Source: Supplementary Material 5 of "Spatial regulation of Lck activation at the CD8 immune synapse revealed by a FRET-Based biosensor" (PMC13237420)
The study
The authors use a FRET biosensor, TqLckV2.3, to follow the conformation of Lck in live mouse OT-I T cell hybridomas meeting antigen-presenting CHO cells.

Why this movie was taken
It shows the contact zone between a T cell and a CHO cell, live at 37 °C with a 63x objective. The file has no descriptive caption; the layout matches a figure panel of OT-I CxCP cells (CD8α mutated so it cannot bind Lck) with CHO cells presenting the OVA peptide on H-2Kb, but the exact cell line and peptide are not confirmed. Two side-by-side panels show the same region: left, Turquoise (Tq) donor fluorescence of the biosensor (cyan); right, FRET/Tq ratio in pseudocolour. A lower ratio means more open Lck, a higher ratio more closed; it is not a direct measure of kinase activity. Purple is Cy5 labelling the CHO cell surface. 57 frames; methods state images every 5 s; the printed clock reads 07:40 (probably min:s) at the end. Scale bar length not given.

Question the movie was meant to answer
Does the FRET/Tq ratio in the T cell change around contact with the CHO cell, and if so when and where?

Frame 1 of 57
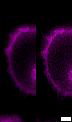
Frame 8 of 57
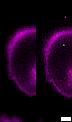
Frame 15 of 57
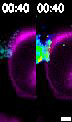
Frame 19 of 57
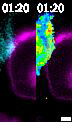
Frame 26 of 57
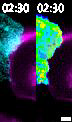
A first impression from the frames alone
Lck biosensor ratio falls within tens of seconds of first touch. Seen: the incoming tip reads high in frames 10-12, mid-scale at 00:20 when it abuts the Cy5 rim, and mid-to-low at 00:40 when it broadens. This is the steepest ratio change in the movie and it coincides with contact. Inference: Lck may open locally on touch, fast enough to precede most downstream signalling. If these are CxCP cells, this would happen without CD8-bound Lck. Alternatives: different parts of the cell enter the view, donor is very dim at first, the leading part may already have been more open than the rear, and the acceptor may bleach.

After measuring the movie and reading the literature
Lck sensor drops at first touch, already published
In the one T cell filmed, the sensor for the kinase Lck shifts towards "open" at the touching end, but not at the rear, about 30-50 seconds after contact; this is the result the source paper itself plots and describes.

The deciding controls could not be run: the paper supplies no movie of a CxCP cell on null peptide, no locked sensor, and no second cell. Everything here rests on 1 of 1 cell.

In that cell, the Lck sensor ratio at the tip does fall soon after it meets the target. In the supplied crop the tip enters high, is mid-scale at 00:20 and low by 00:40-00:50. The first frames hold only 11-83 nearly dark pixels, so alone they prove little. Interior pixels with adequate donor still fall in colour rank from 0.61 at 00:20 to 0.30 at 00:50, though the value rebounds partly at 01:00.

The worry that different parts of the cell slide into view is settled by the second movie, which is the same contact rotated by about 60 degrees (correlation about 0.92). There the front quarter falls from 0.65 at 20 s to 0.42 at 50 s while the rear stays near 0.7. Across nine choices of erosion and front width, all four frames at 30-60 s lie below every earlier frame in eight choices. A cell-wide process such as bleaching cannot give this front-only step.

Against this, thin rear regions also read low before contact, and the front sheet is ragged and changing shape at 30-50 s. Its half-width, however, is unchanged between 20 and 30 s, when the gap jumps. Comparing pixels of equal donor and depth gives no gap before 30 s and -0.24 at 30-60 s, but almost none in some frames at 60-110 s and none after 150 s. The later low front is therefore insecure. The rear and whole cell also decline late, which could be bleaching or biology, and does not obviously fit the raised cytosol in Fig. 4d.

The source paper makes this fall its own result. Fig. 4e is this movie, the supplement confirms it, Fig. 4c-d plot the CxCP synapse falling to about 0.5 and 0.7 by about 50 s, and the text describes opening in the first 60 s and credits Lck free of CD8. Wild-type cells fall more slowly, and are flat on null peptide. The authors warn that open is not the same as active.

So the fall is seen; local sensor opening is inferred, at about 70%. Cause, kinase activity and order relative to later signalling are untested here. Nothing is new beyond the paper.

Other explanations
1. A different part of the cell enters the crop. FOR: the crop alone cannot exclude it. AGAINST: S6 shows the whole cell and the front itself falls from 0.65 to 0.42 between 20 and 50 s. About 3%.

2. The leading part was already more open. FOR: true in part; the front is 0.08 below the rear before touch and drifting down (slope p = 0.03). AGAINST: the gap about triples in a step, and the earlier gap nearly vanishes after matching. Contributes, not the cause.

3. Thin sheet, edge or dim-donor optics. FOR: edges read 0.1-0.2; before contact thin rear pixels read 0.12 below deep rear pixels; at 30-40 s the front sheet is ragged and donor falls to 93-99. AGAINST: deeper erosion (4-6 px) keeps the fall; front half-width is the same at 20 s (6.3) and 30 s (6.4) while the gap jumps from -0.06 to -0.25; the gap does not follow half-width in the thin-reads-low sense (rho -0.37, p = 0.09); the matched test keeps it at 30-50 s. About 15%.

4. Movement or curling of the sheet, changing the membrane-to-cytosol mix. FOR: shape change coincides; matched gap is nearly gone in some frames at 60-110 s. AGAINST: the unmatched front stays low to the end; the published WT/VSV trace is flat. About 10%.

5. Acceptor bleaching. FOR: the rear falls steadily after 150 s (-0.09 per 100 s, p = 1e-8). AGAINST for the step: bleaching would be cell-wide, and the rear is flat then. Under 3% for the step; open for the late decline.

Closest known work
PMC13237420 (opened): the source paper is the nearest. Same movie, same fall, same timing, same reading including CD8 independence, plus WT and VSV comparisons. What is left as new: nothing firm.

PMC8542885 (opened, passages): free and CD8-bound Lck recruitment at OT-I hybridoma/CHO contacts, fixed after 30 min. Same cell system; measures recruitment, not conformation or the first minute.

PMC4782156 (opened, passages): open-locked Lck clusters in Jurkat cells on antibody-coated glass. Same theme; no contact-timed ratio.

Stirnweiss et al., Sci Signal 2013 (NOT opened, not found in the open set; seen as reference 4 of PMC4782156): title states that T cell activation causes conformational change in Lck. A lead only.

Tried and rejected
Whole-mask hue medians: edge pixels dominate small masks. Upright template matching of S5 in S6: ambiguous; rotation solved it. The '<12 px of CHO' zone: empty in many frames because the CHO mask was unstable, so distance quantiles were used. Absolute ratios: not attempted, since the Fig. 4f colour bar does not visibly match the movie's colours. Front half-width as the cause: not supported. Late decline of rear and whole cell: real in the colours, but bleaching and biology cannot be separated without the acceptor channel. Six literature searches found no closer open paper.

